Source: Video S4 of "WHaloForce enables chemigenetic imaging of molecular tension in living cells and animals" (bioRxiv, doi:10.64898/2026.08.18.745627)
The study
The authors build a HaloTag-based sensor, carrying one bound dye, that is designed to lengthen its fluorescence lifetime when the host protein is pulled. They insert it into force-bearing proteins in cultured cells, mouse tissue and living C. elegans.

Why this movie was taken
To follow the laminin sensor live through one early ovulation (the second) in a young adult hermaphrodite. The worm carries CeLam-WF, the sensor inserted into endogenous laminin γ1 (LAM-2), a basement membrane protein, labelled with the dye JFX554. It is anaesthetised and immobilised. Top: lifetime colour map (blue 0.5 ns to red 2.5 ns), brightness scaled by photon count. Middle: raw photon counts; the red line traces the bottom edge of the germline, spermatheca and uterus. Bottom: a title at first, then a kymograph of lifetime along that line, time running downward, revealed as the movie plays. Intestine, germline, spermatheca (Spt) and uterus are labelled on the first frame. 150 frames over 19.5 min, about 7.8 s apart. Scale bar 20 µm.

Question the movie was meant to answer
Does the laminin sensor's lifetime at the spermathecal basement membrane change during a single ovulation, and if so, where, when and by how much?

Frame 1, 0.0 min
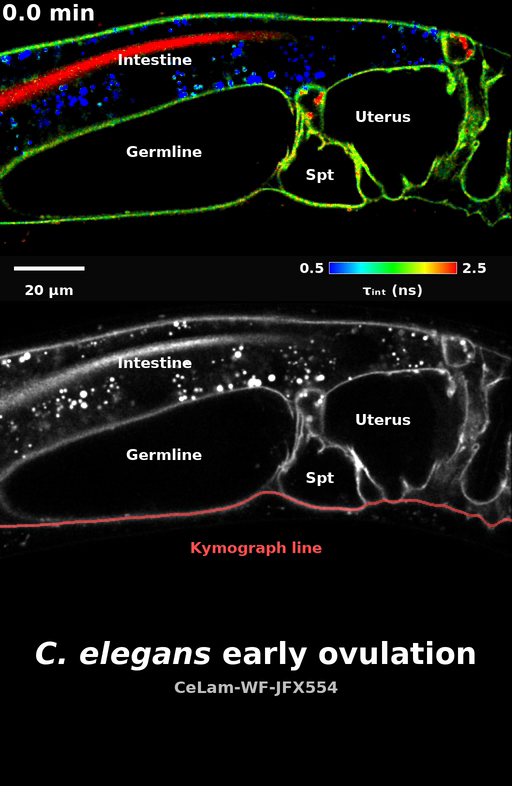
The hermaphrodite's spermatheca is a contractile epithelial tube that stores sperm between the ovary and uterus. Known from other work: gonadal sheath cells contract and pull the distal neck over the mature oocyte, which enters and is fertilised while stretching the bag. Calcium-triggered actomyosin contraction later pushes the embryo through the spermatheca-uterine valve. The basement membrane on the epithelium's outer face, a sheet of laminin and type IV collagen, must deform with it. CeLam-WF reports from within that sheet, so a longer lifetime should mean more tension on laminin, and the experiment asks whether one ovulation changes it.

The spermatheca now appears to be before oocyte entry: its laminin outline is small and angular, and the germline outline narrows to a closed-looking neck beside it. The wide proximal gonad probably holds the waiting oocyte and the broad uterus perhaps the first embryo, though both are unlabelled. Laminin already has an intermediate lifetime, roughly 1.5 to 2 ns, perhaps slightly longer around the spermatheca than along the germline. This is a baseline, not proof of resting tension. The short-lifetime gut granules and long-lifetime intestinal lumen are probably autofluorescence or stray dye, and do not report laminin force.

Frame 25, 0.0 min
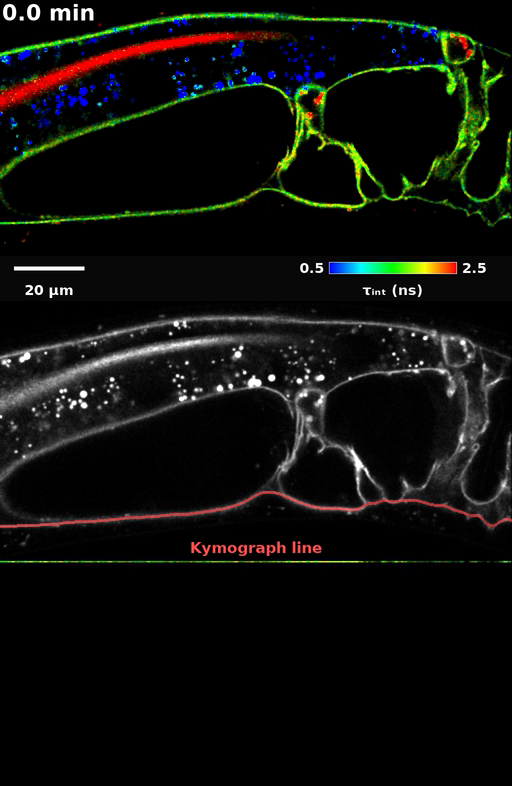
The ovulation has not visibly advanced: the clock still reads 0.0 min, and the empty-looking spermatheca keeps its angular shape beside the narrow germline neck. The first kymograph row now gives the starting reading along the ventral basement membrane. Laminin under the spermatheca has a slightly longer lifetime than laminin under the germline or uterus, which supports the hint in the earlier note. One row cannot separate this small difference from photon noise.

If it persists, the spermathecal sheet may already carry more load before an oocyte enters, perhaps because the contractile cells attached to it hold some resting tone. Against that, other work describes the empty spermatheca as relaxed and compact, and cut actin fibres there barely retract (PMC11518831). A different local matrix composition or dye environment could give the same offset, so the change over time within this segment will be the stronger test. Laminin is brightest where the spermatheca meets the uterus, probably because folded or adjoining sheets overlap there. That brightness reports the amount of sensor, not tension.

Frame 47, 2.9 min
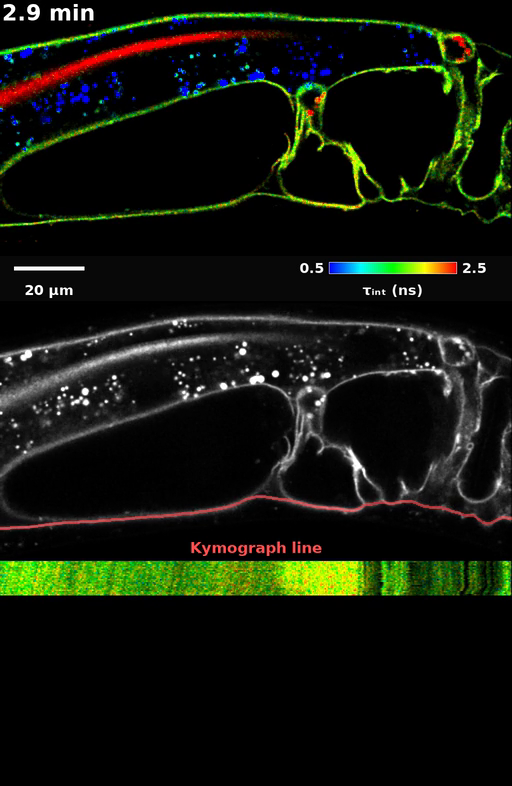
The spermatheca is still waiting for its oocyte: over these three minutes its laminin outline stays small and angular and the germline neck stays narrow. The proximal gonad's ventral edge shifts slightly and a loose fold of laminin appears briefly at its far end. These small movements may come from the contractile sheath, which in other work contracts rhythmically before ovulation, but they do not yet open the neck.

The kymograph now settles the earlier doubt about noise. Laminin under the spermatheca holds a longer lifetime in row after row, about 0.17 ns above the germline, with a fairly sharp step at their junction. Such a steady offset fits resting load, yet a fixed difference in matrix or dye environment would look the same.

Absolute lifetime is already creeping up by roughly 0.05 ns, and it does so in the spermatheca, the germline and the dorsal body wall alike. A rise shared by tissues with different loads is probably drift in the dye or imaging, so only the spermatheca's offset from its neighbours can report on ovulation.

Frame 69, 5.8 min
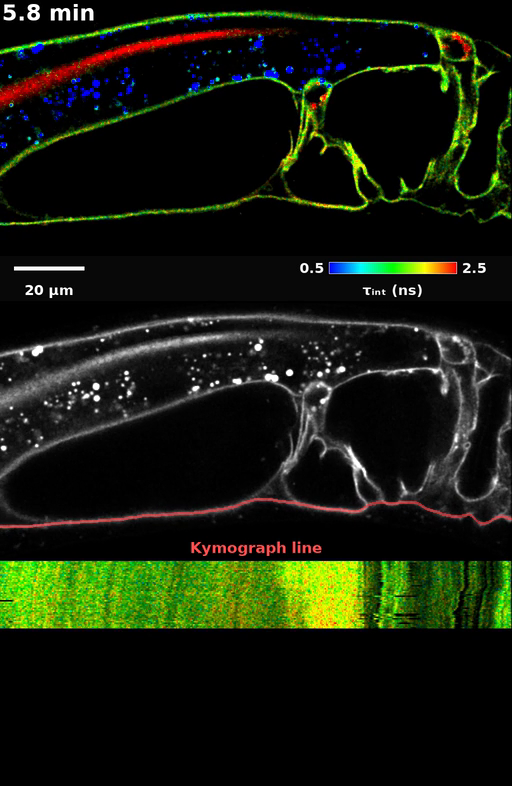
The spermatheca still has not taken in an oocyte: its neck stays narrow and its laminin outline small and angular. The proximal gonad is not quite still, however. Its laminin edge puckers briefly, first on the side facing the gut near 4.6 min and later on the ventral side, then smooths again. Such short-lived, local dimples fit weak contractions of the sheath cells, whose actomyosin would pull on this matrix, though no muscle is labelled.

The germline-spermatheca junction creeps about 2 µm toward the uterus, and the step in the kymograph moves with it, while the uterine end of the spermathecal segment stays put. The ventral spermathecal sheet therefore shortens slightly, from about 25 to 22 µm, by cell contraction or by being pushed from the gonad side. The long-lifetime zone follows the sheet's edge, so it belongs to that tissue rather than to a fixed spot in the field.

Laminin lifetime under the spermatheca keeps lengthening slowly, but the germline and body wall lengthen in step. The offset stays near 0.2 ns, so the puckering brings no detectable added load.

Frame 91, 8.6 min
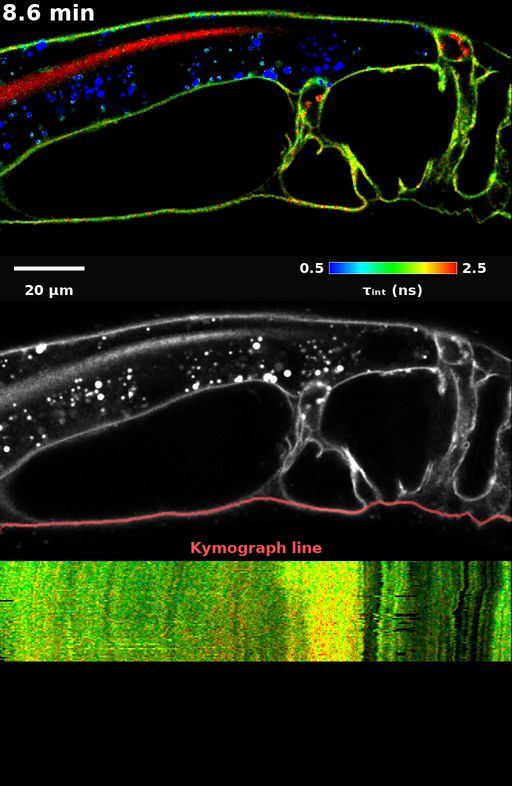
The oocyte still has not entered, and laminin continues to outline a small, angular spermatheca beside a narrow neck. The proximal gonad puckers again on its ventral side around 7.2 to 7.6 min and smooths out, fitting sheath contractions that do not yet open the entrance. The matrix at the far side of the uterus also crumples and recovers near 7 min, perhaps from a muscle twitch there. By 8.6 min, the laminin loop beside the gut is longer and the spermathecal roof slightly reshaped, which may reflect pulling on the neck or a small shift in the optical section.

Both ends of the ventral spermathecal segment now stay nearly fixed, about 22 µm apart. Its lifetime has reached about 2.0 ns, some 0.1 ns longer than at the start, but the germline and the dorsal body wall have lengthened at almost the same rate, near 0.14 ns per ten minutes. The spermatheca's lead over the germline is still 0.18 to 0.19 ns. The rise is therefore shared drift, and the wait for the oocyte adds no measurable tension on spermathecal laminin.

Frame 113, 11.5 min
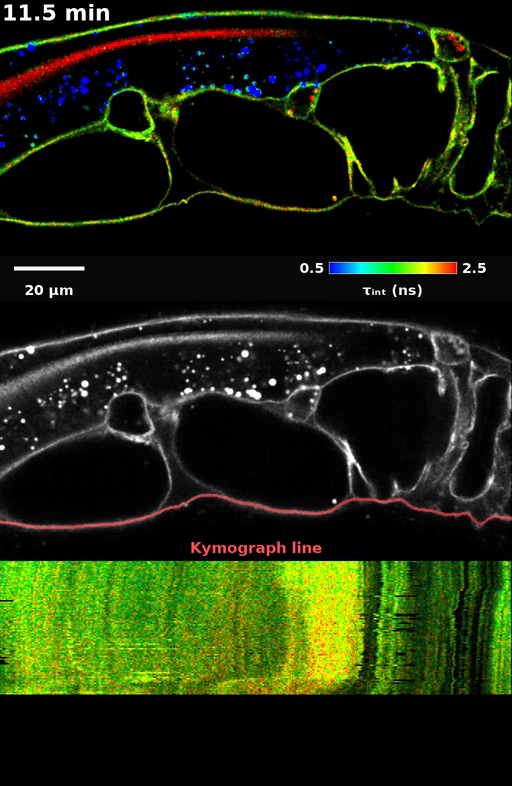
The oocyte has ovulated: the spermatheca has taken in a large unlabelled body and closed behind it. The gonad indents on the gut side from about 9.0 min, and its laminin crumples ventrally by 9.7 min, fitting a strengthening sheath contraction. The neck is still shut at 10.1 min and wide open one frame later, at 10.2 min. Its lips are then drawn over the oocyte within about half a minute, and by 11.4 min they have met, leaving a shorter gonad behind. Laminin still spans the uterine end, so the exit looks shut. The small laminin-lined pocket beside the neck is probably a bulge of proximal gonad set off by the constriction fold.

Under the spermatheca, the basement membrane roughly doubles in length, from about 22 to 43 µm, mostly toward the germline, and dims as it thins or unfolds, most of all next to the exit. Yet its lifetime hardly responds. The well-lit part of the sheet changes by about 0.01 ns and stays 0.17 to 0.18 ns above the germline, as before entry. Its uterine half gains perhaps 0.03 ns while the ovarian half falls slightly. A doubling in length thus does not visibly lengthen the sensor's lifetime overall, perhaps because folds and slack are taken up first.

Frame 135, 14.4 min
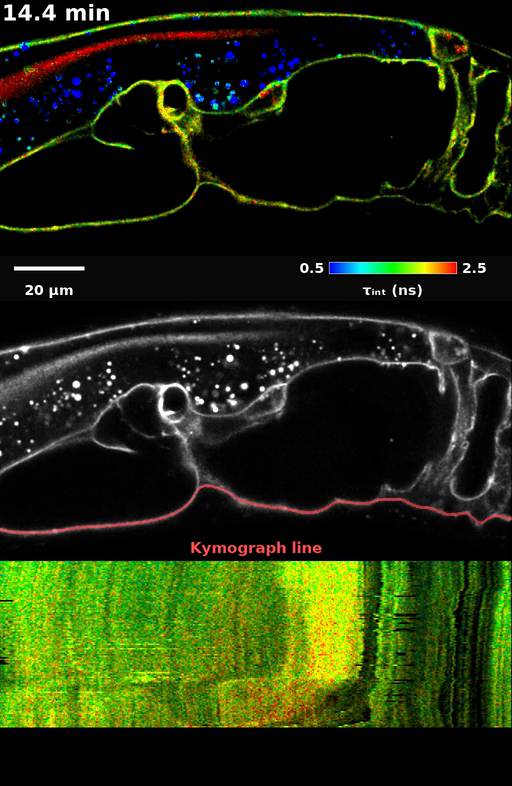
The spermatheca opens its uterine exit and begins expelling its contents. The exit carries two laminin layers and they part in turn: the spermathecal layer breaks near 12.8 min and the uterine layer thins, bows and shows a clear gap by 13.6 min, a little over three minutes after the neck opened. By 14.4 min the two spaces are continuous. The ovary-side wall starts advancing near 12.8 min and has moved about 6 µm toward the uterus, fastest at the end. This fits actomyosin contraction behind the unlabelled embryo.

The ventral sheet recoils at the same time, and mainly from its uterine end. The foot of the parted spermathecal layer slides about 24 µm toward the germline between 12.8 and 14.5 min, leaving a segment close to its length before entry. Laminin thickens along the ovary-side wall and forms a bright loop at the dorsal neck, probably folding as the sheet shortens.

Laminin lifetime gives little sign of this. While the bag is occupied, the sheet stays about 0.18 ns above the germline, as before entry. Only its uterine half rises, to 0.20 to 0.23 ns, and the ovarian half falls, so stretch adds at most a small local load.

The pocket opens into the proximal gonad by 12.4 min, leaving a laminin flap.

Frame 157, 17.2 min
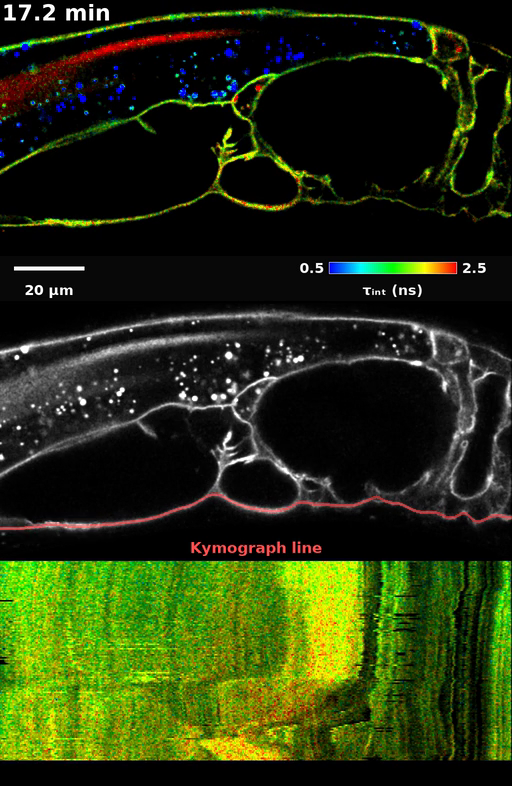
The spermatheca has expelled its contents and reclosed as a small, empty-looking chamber. At 14.7 to 15.1 min it is squeezed to a narrow wedge of folded, laminin-rich wall behind the embryo. A small space then opens out of that wedge from about 15.3 min, so the bag contracts beyond its resting shape before it relaxes. The exit is still open at 15.8 min, with laminin lips projecting from both sides. By 16.1 min they meet, and a laminin wall separates the chamber from the broad uterine body, which presumably includes the new embryo. The dorsal laminin loop opens by 15.2 min and leaves branched pleats at the neck, probably surplus sheet that has buckled rather than shortened.

The ventral segment brightens as its matrix is packed back into about 22 µm, and bright knobs along it smooth away by about 16 min. The whole chamber then shifts some 4 µm toward the uterus.

Its lifetime is about 0.16 to 0.17 ns above the germline, close to the value before entry, and the small extra lead of the uterine half has gone. The raw value is the longest yet, but the germline has lengthened just as much. A dip of about 0.04 ns during expulsion may be brief unloading, though the traced edge crosses folds there.

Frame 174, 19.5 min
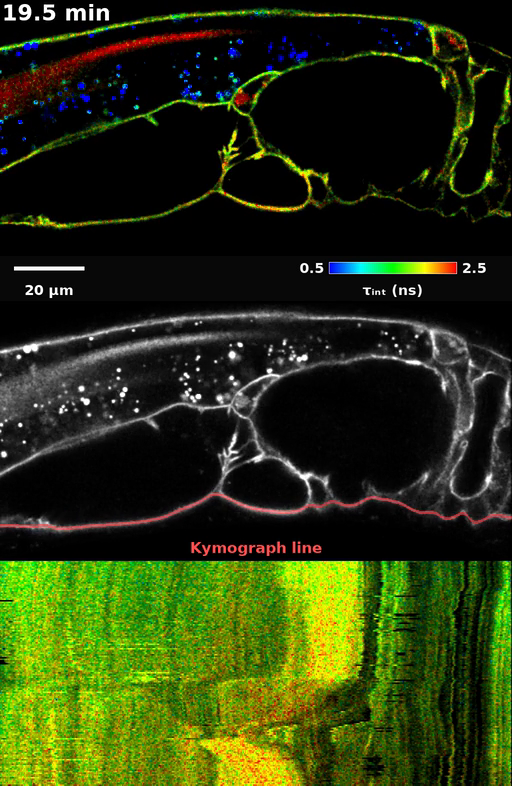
The spermatheca has returned to its resting, closed state and is relaxing slightly in length. Laminin still seals both ends, and no new oocyte enters. The chamber's uterine end creeps about 3 to 4 µm toward the uterus while the neck moves little, so its ventral wall lengthens from about 23 to 26 µm, perhaps as the expulsion contraction eases. The pleats at the neck persist, which suggests the surplus matrix is not quickly remodelled. The gonad's far ventral edge smooths by 17.6 min and puckers again by about 18.8 min, fitting resumed weak sheath contractions.

Ventral spermathecal laminin stays near 2.1 ns, about 0.2 ns longer than in the first minutes. The germline has gained the same amount, from about 1.70 to 1.93 ns, and the dorsal body wall gained nearly as much, so this is not residual tension from the ovulation. Relative to the germline, the spermathecal lead was 0.18 to 0.20 ns before entry, about 0.18 ns while occupied and is about 0.16 ns now. Across the movie, then, one ovulation leaves no lasting change that stands out from drift, and the only ovulation-timed rise was small and confined to the sheet's uterine half.

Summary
The spermatheca takes in an oocyte and later expels it, and its laminin-containing basement membrane has to stretch and recoil each time. Until about 9 min it stays small and closed while the proximal gonad puckers intermittently, probably from sheath contractions. The gonad then indents and its laminin crumples; the neck opens at 10.2 min, is drawn over the unlabelled oocyte, and has closed behind it by 11.4 min. The ventral basement membrane lengthens from about 22 to 43 µm and dims, as expected if it stretches or unfolds. The exit's spermathecal laminin layer parts near 12.8 min and its uterine layer by 13.6 min. The ovary-side wall advances meanwhile, fitting the actomyosin contraction known from other work, and the sheet's uterine end slides about 24 µm back toward the germline by 14.5 min. The bag is squeezed to a wedge near 15 min, a small chamber reopens, and the exit has resealed by 16.1 min beside an enlarged uterus. Pleats persist at the neck. By 19.5 min the chamber has lengthened slightly to about 26 µm, and no second oocyte has entered.

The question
Answered for this edge and this animal: the ovulation itself changes lifetime little. Raw lifetime under the spermatheca climbs from about 1.9 to 2.1 ns, but steadily from the first minutes. The germline climbs equally (about 1.70 to 1.93 ns) and the dorsal body wall nearly so (1.58 to 1.75 ns), so most of the rise is shared drift. Relative to the germline, the spermathecal sheet leads by 0.18 to 0.20 ns before entry, about 0.18 ns while occupied and about 0.16 ns after exit. Within it, the uterine half gains roughly 0.03 to 0.05 ns while occupied, most clearly at 12.5 to 14 min, and loses it after exit, while the ovarian half falls by a similar amount. That is a modest, local, reversible rise at most. Whole-sheet changes below about 0.03 ns would be missed; values are read from display colours, the stretched sheet is dim, and there is no force-insensitive control.

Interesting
1. Spermathecal laminin has a longer lifetime before any oocyte enters, with a sharp step at the germline junction, and the offset survives the whole cycle. The offset is certain, its cause is not: resting load, load left by the first ovulation, or a different matrix environment. The empty spermatheca is described as relaxed (PMC11518831), which weakens resting tone. Compare a force-insensitive sensor and animals before their first ovulation.

2. The sheet doubles in length with almost no lifetime response, although cut actin fibres retract far more in occupied than in empty spermathecae (PMC11518831). Cells may carry the load, or folds and type IV collagen may spare laminin. The weak response is fairly certain in this plane, the reason is a guess. Hold the stretch longer by blocking exit, and see whether laminin lifetime then rises.

3. Recoil is uneven: knobs on the ventral sheet smooth out within about 1.5 min, while the neck forms a loop (14.4 min), then pleats that last at least three minutes (19.5 min). The pleats may store surplus matrix for the next stretch. The folding is clear, its function is a guess. Image volumes across successive ovulations, with photoconverted patches of matrix, to see whether the same pleats reopen.

